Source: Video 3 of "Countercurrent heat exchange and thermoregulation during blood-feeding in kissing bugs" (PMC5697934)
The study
The authors ask how the blood-sucking bug Rhodnius prolixus copes with the heat of a warm blood meal. They combine infrared thermography, histology, micro-CT and synchrotron X-ray imaging of the head.

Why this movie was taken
It is part of the live imaging of the ingestion apparatus. A starved fifth-instar larva, free to move in a plastic holder, feeds through a latex membrane on warm defibrinated rabbit blood. It is seen in dorsal view by transmitted X-rays (filtered white beam). In these experiments the blood carried an iodine contrast agent, so blood-filled parts of the alimentary canal look relatively dark. Imaging began after 1 to 3 min of feeding, at about 6.5 frames per second; the playback speed is not stated. Effective pixel size was 4.3 µm at the detector; no scale bar or clock is visible in the frames supplied. The file opens with a title card. Labels in the last frame mark head (left), thorax and abdomen (right), cibarial pump, pharyngeal pump and trachea.

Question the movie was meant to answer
What do the labelled pumps do during blood intake, and how are the tracheae arranged around them?

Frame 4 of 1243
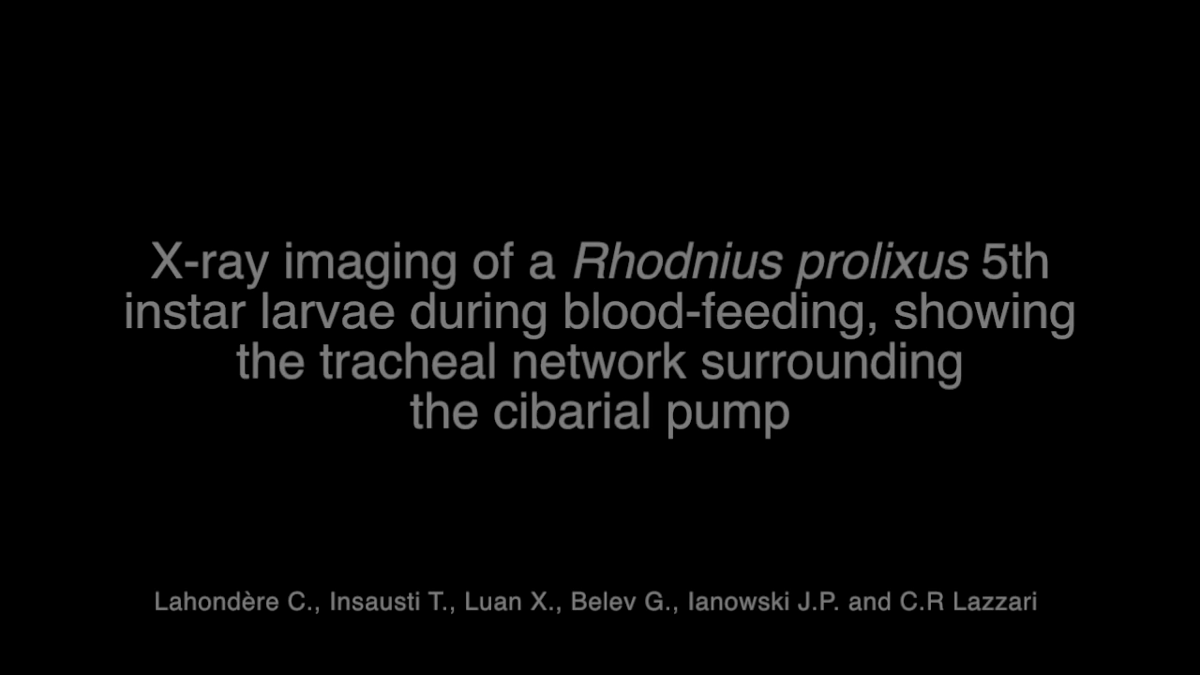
The feeding apparatus of a *Rhodnius* larva is a suction system built into the head. Piercing stylets form a narrow food canal that leads to the cibarial pump, a stiff cuticular trough closed by a flexible dorsal wall. From other work on this bug, large dilator muscles attached to the head capsule lift that wall and draw blood in; when they relax, elastic recoil drives it backward. The pharyngeal pump lies behind and probably helps pass each bolus on through the oesophagus to the distensible anterior midgut. A fifth instar can take several times its own weight within minutes, so these muscles do sustained, rapid work while warm blood floods the head. Tracheae, air-filled cuticular tubes, bring them oxygen by the gas route, independent of haemolymph.

The experiment will follow this in a living larva: iodine makes blood absorb X-rays, while air in the tracheae absorbs very little. From above, the pump wall should move largely along the beam, so filling may appear mainly as changing darkness.

The larva's state cannot be judged yet, because this frame holds only the title card, which announces the tracheal network around the cibarial pump. By protocol, the larva had already fed for 1 to 3 minutes when imaging began.

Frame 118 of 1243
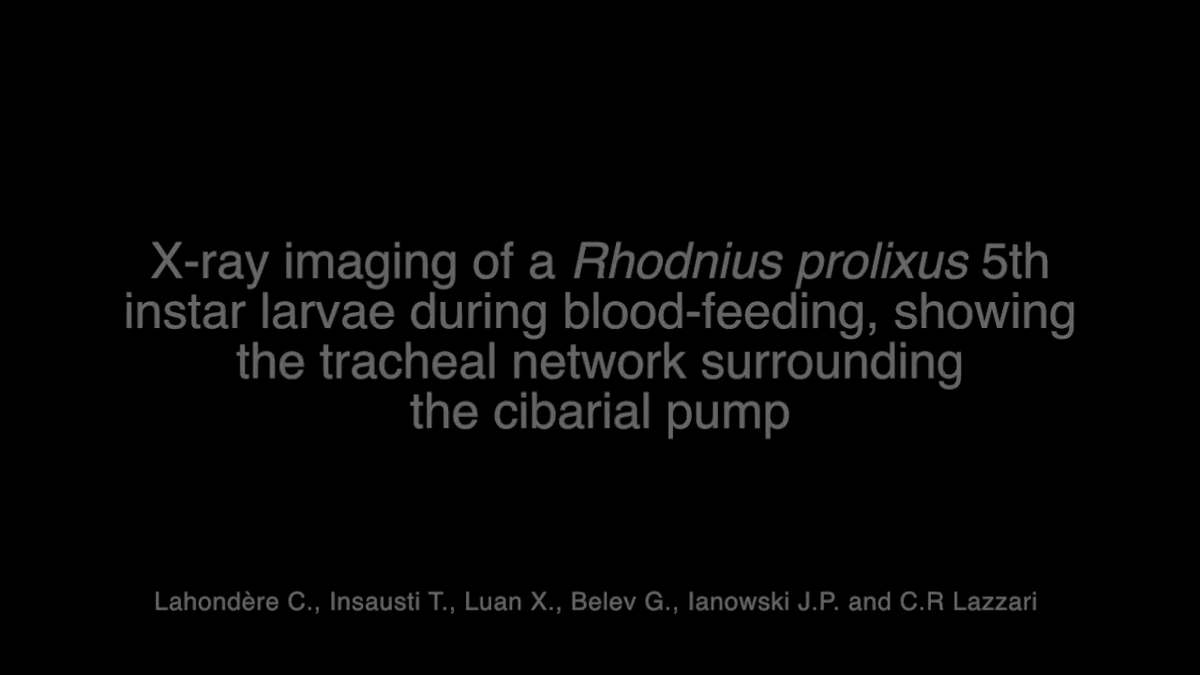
The larva has not yet come into view, so its pumps and tracheae cannot be judged: only the title card is shown through this interval, and it is now fading out. These frames therefore tell us nothing about pumping rate, filling or tracheal layout, and they do not count as feeding time.

When the head appears, two things will be worth separating. A cibarial pump that is working should darken and lighten rhythmically as iodinated blood enters and leaves it, and if the pharyngeal pump passes each bolus on, its filling should follow with a consistent delay. Tracheae should stay pale, since air absorbs little; if they shift or narrow in step with the pump, that would probably reflect muscles and pump wall pushing on them, and would not by itself show active ventilation.

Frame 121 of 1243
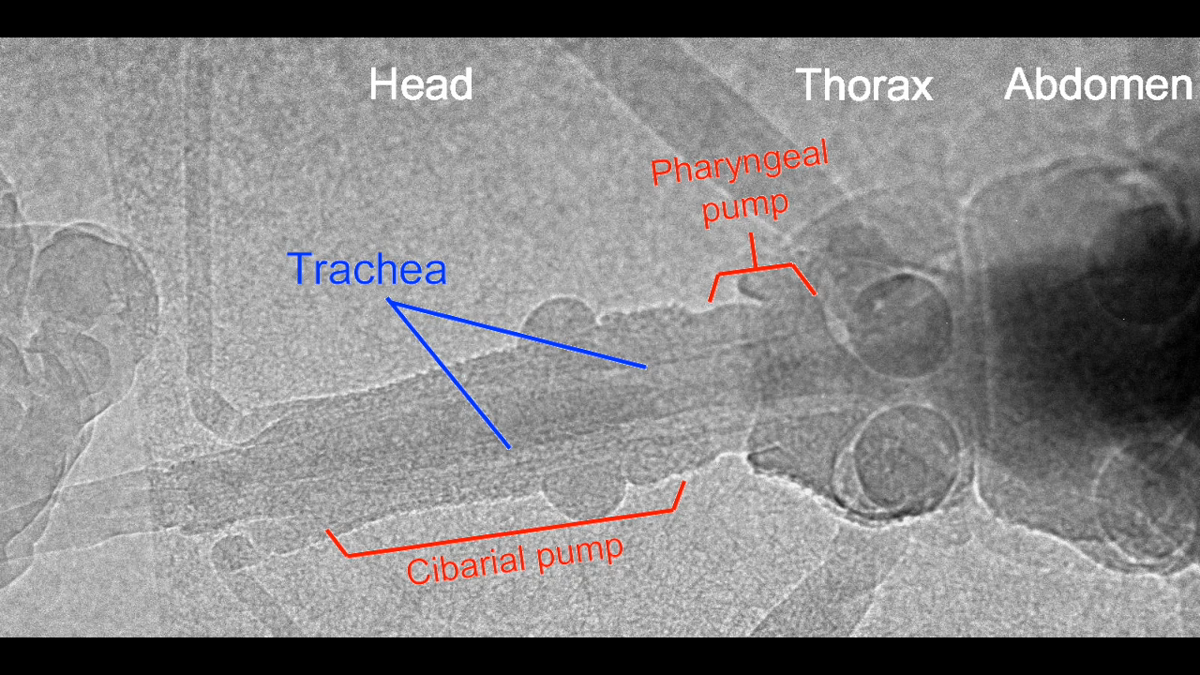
The larva has already moved blood through its head and is storing it further back. A dense mass behind the first leg bases is probably the anterior midgut filled with iodinated blood, although body thickness adds to its darkness. It overlaps what look like more leg bases, so the filled gut probably reaches into the thorax. This fits a meal begun before imaging, but the cut from the title gives no filling rate.

The cibarial pump occupies much of the long head, extending past the eyes, and the much shorter pharyngeal pump lies just behind it near the neck. This suggests a large suction chamber feeding a small relay, but one view cannot show their strokes or timing.

The tracheae run lengthwise as fine pale lines flanking the denser midline and continue toward the thorax. That path would suit oxygen supply to the pump muscles; closeness alone does not show heat exchange, and depth is lost in projection.

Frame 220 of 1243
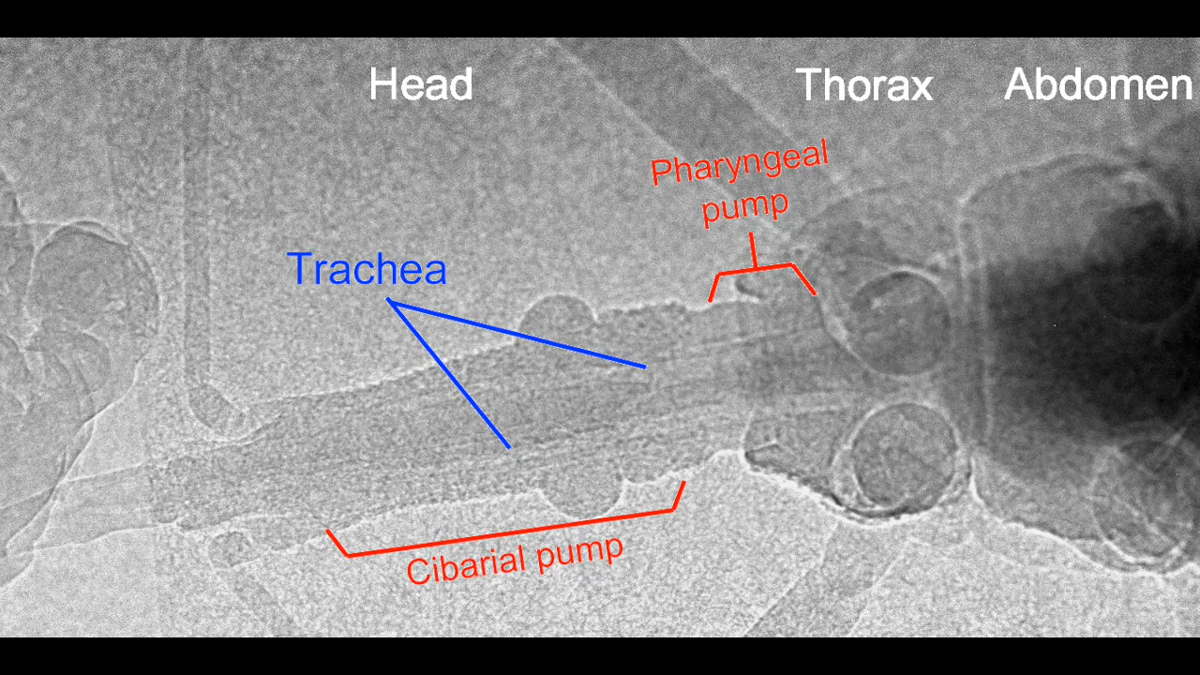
The larva works its cibarial pump steadily while the head capsule makes no visible stroke. The midline canal darkens and pales along its whole length about six times in 22 successive X-ray images, roughly once every three to four, as muscles inside the rigid head refill and release it. At 6.5 images per second that is an apparent 1.9 fillings per second over 3.4 s; strokes faster than half the imaging rate would look slower than they are. The narrow canal leading back to the pharyngeal pump tends to be dense when the cibarium is pale, so the two probably fill alternately. The wider pharyngeal band stays dense throughout, so it does not empty with each stroke.

The anterior midgut meanwhile makes a slower movement. Its neck end pales first, then the dense core further back pales, and the front refills before the neck end begins to pale again at the end. This backward order fits a contraction travelling from the neck toward the abdomen, as in peristalsis, better than blood sloshing. Net filling cannot be read from it.

The tracheae stay pale and continuous beside the pump.

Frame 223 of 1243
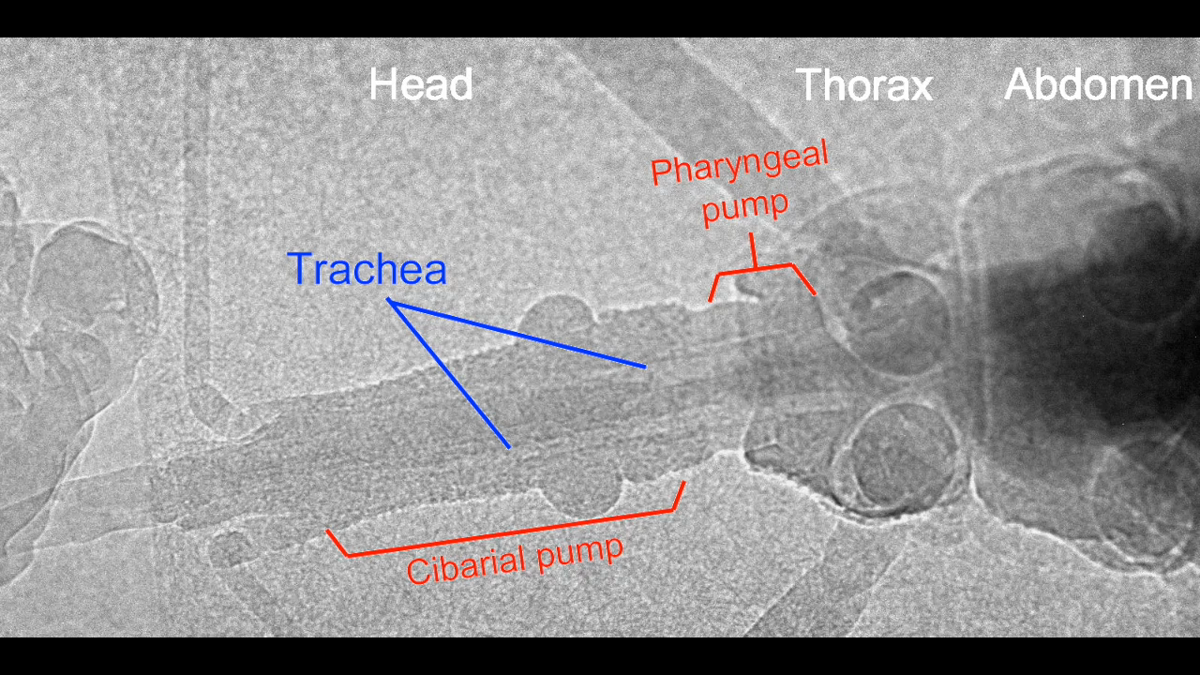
The larva probably has blood in the canal behind its cibarial pump. Only one new X-ray image separates these moments, about 0.15 s, and in that step the narrow canal leading to the pharyngeal pump becomes denser while the cibarial midline stays near the middle of its range. That is what a bolus passing backward would look like, but a single image is near the noise. Overall brightness across the field also jumps, so the apparent darkening of the head and gut is mostly uneven beam intensity, and it does not show the pump refilling.

The anterior midgut is not gaining blood here. With the brightness change allowed for, its front is slightly paler, especially along one flank, which fits the beginning of another contraction near the neck. A change this small over one image needs the following images to confirm it.

The tracheae remain pale and open alongside the canal.

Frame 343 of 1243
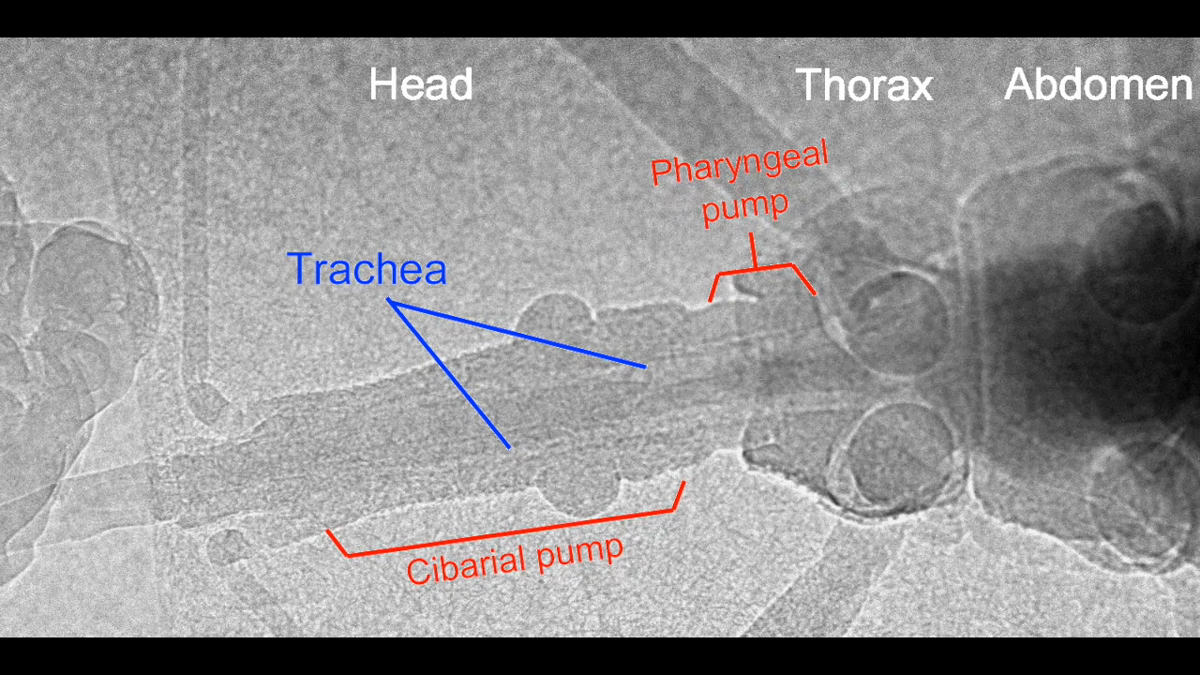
The larva keeps up a regular pumping cycle. The cibarial midline fills and empties about seven or eight times in some 26 images, an apparent 1.9 per second, and the canal leading into the pharyngeal pump becomes dense as the cibarium pales. The alternation is consistent here, so blood is probably passed from one chamber to the next, although about three to four images per cycle is too coarse to measure the delay. In mosquitoes, which also pump with two chambers, pharyngeal strokes follow cibarial strokes by 10 to 30% of a cycle (PMC5861067). The wider pharyngeal band is dense for most of the interval, thins as the front of the gut contracts late on, and partly returns.

The anterior midgut makes two contractions. Each begins as paling at the neck end and then moves into the core, which recedes from the first leg bases; the front refills between them, and the second is passing through the core at the end. The repeat, about 3 s after the first, favours rhythmic peristalsis. Blood may be collecting further back, out of view.

The tracheae stay open beside the pump.

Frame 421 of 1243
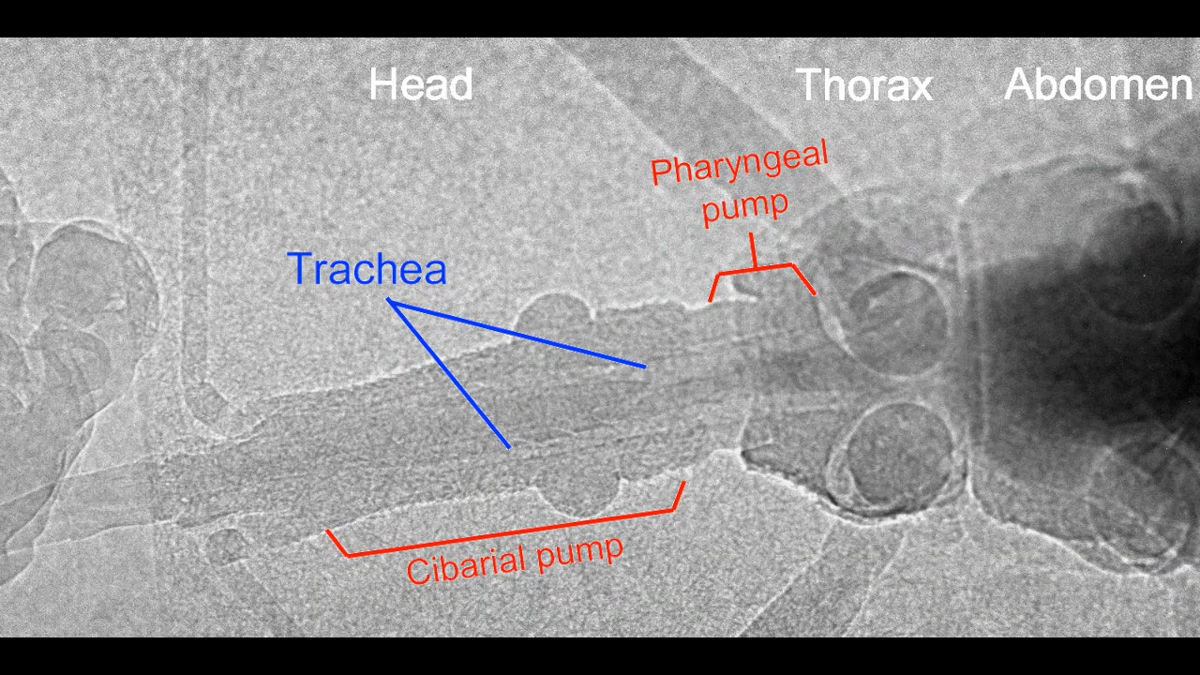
The larva's two pumps go on filling alternately. The cibarial midline swings through its full range four to five times in 17 images, and the canal behind it is usually dense when the cibarium is pale, as expected if each stroke delivers blood toward the pharynx. The wider pharyngeal band behaves differently: it stays fairly dense at first, thins clearly late in the interval and only partly returns at the end. That is slower than the strokes, so it probably reflects how much blood the pharynx holds from one gut contraction to the next, and it rules out a permanently full passage.

The anterior midgut finishes one contraction early on and refills at its front. Toward the end its leading zone between the first leg bases pales, leaving a sharper edge on the dense core behind. This looks like the start of the next backward-moving contraction, and it comes as the pharyngeal band is thinnest. The two may be linked, but one coincidence does not show cause.

The tracheae keep their course and stay open beside the pumps.

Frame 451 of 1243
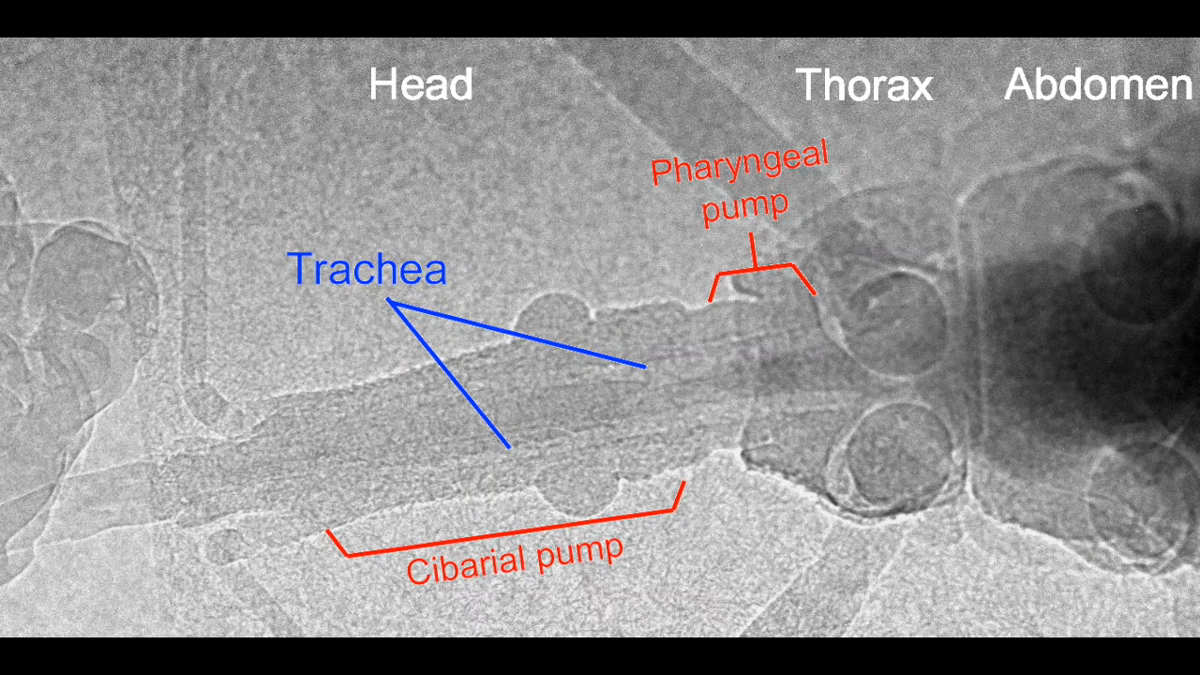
The larva's anterior midgut sends its contraction backward. The leading zone near the neck is pale at first and refills, one flank and then the other pales briefly, and by the end the dense core has drawn back toward the abdomen, leaving a greyer zone just behind the neck. The leg bases and body wall hold nearly still, so the gut wall is the likeliest cause. The front refills while blood further back is being displaced, and that order fits peristalsis carrying the meal backward; it does not mean the larva is losing blood.

The pharyngeal band grows denser through the interval and is full at the end, as the neck end of the gut refills. Newly pumped blood may therefore be collecting along this passage while the contraction moves on. The cibarial midline completes one to two cycles in six images, with the canal behind it dense when it is pale, so alternating filling continues underneath the slower change.

The tracheae remain open beside both pumps.

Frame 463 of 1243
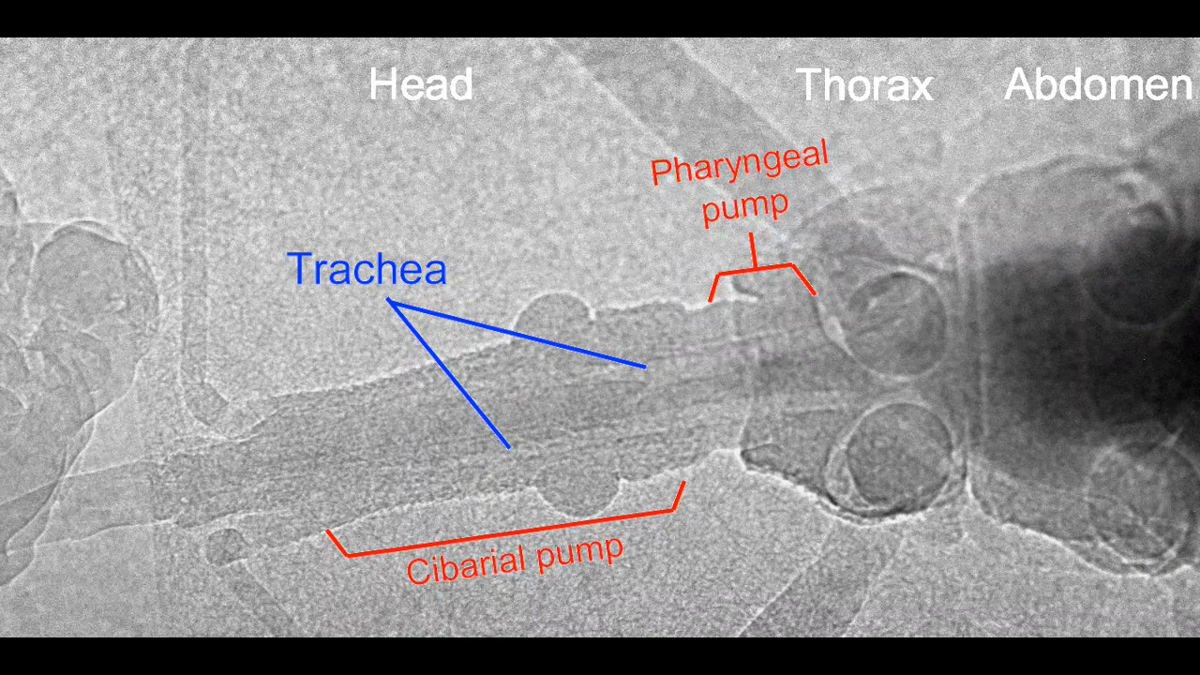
The larva's gut contraction moves deeper over this short interval of three images, about half a second. The part of the dense core further from the neck pales, while the zone closest to the first leg bases stays grey and filled. The contraction is therefore travelling backward as the front remains refilled, and this does not amount to the whole front reversing its retreat.

The pharyngeal band stays dense throughout. The canal leading into it is densest while the cibarial midline is pale and thins again by the end, when the cibarium holds a moderate amount. That is compatible with one bolus leaving the cibarium and moving on, though three images cannot define a stroke. The rostrum base, antennal bases and front of the head stay in place, again as expected of suction by internal muscles.

The tracheae remain open.

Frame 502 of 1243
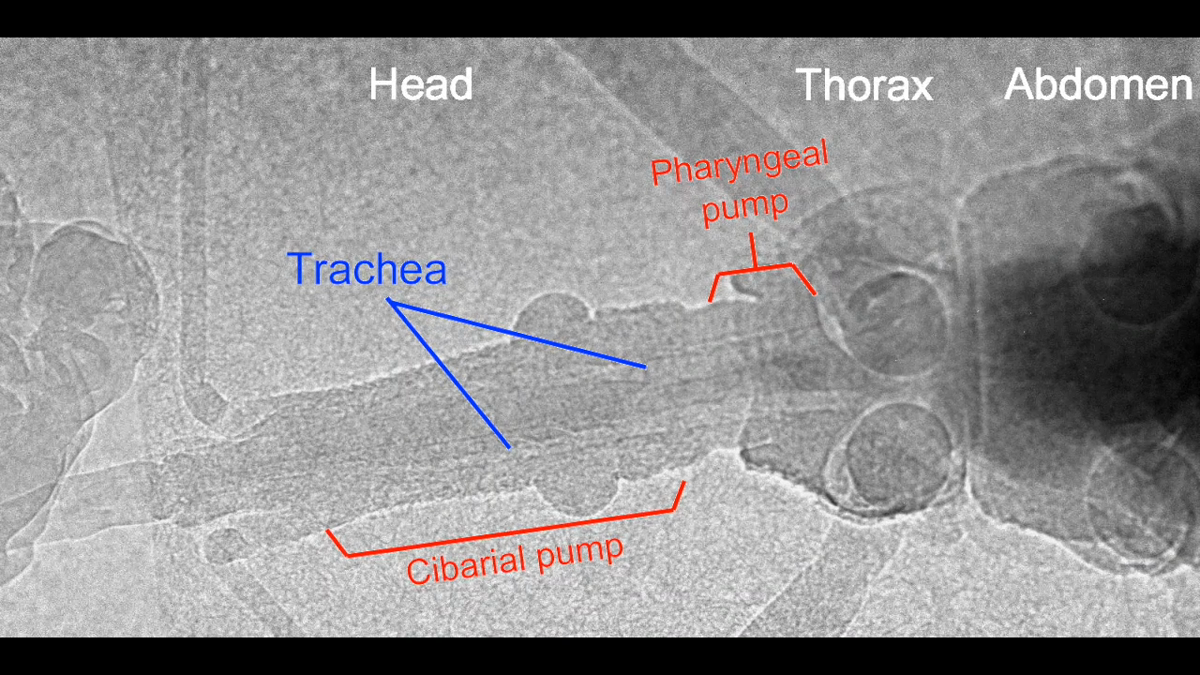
The larva's anterior midgut recovers from its contraction. The dense core spreads forward again and by mid-interval lies close behind the first leg bases, while the leading zone between those bases starts to pale near the end. The gut wall has probably relaxed behind the contraction and let the front refill, and blood is then drawn or pushed on from the neck end. Flank changes are small and give no separate sign of side-to-side sloshing.

The pharyngeal band is dense at first and then thins steadily, to about two thirds of its initial excess density at the end. The pharynx therefore holds less blood as the gut front fills, which suggests, without proving, that its contents have moved on. The cibarial midline still completes about two cycles in eight images, so intake has not paused. Alternation with the canal behind it is weak over so few images.

The tracheae stay pale and open on both sides of the canal.

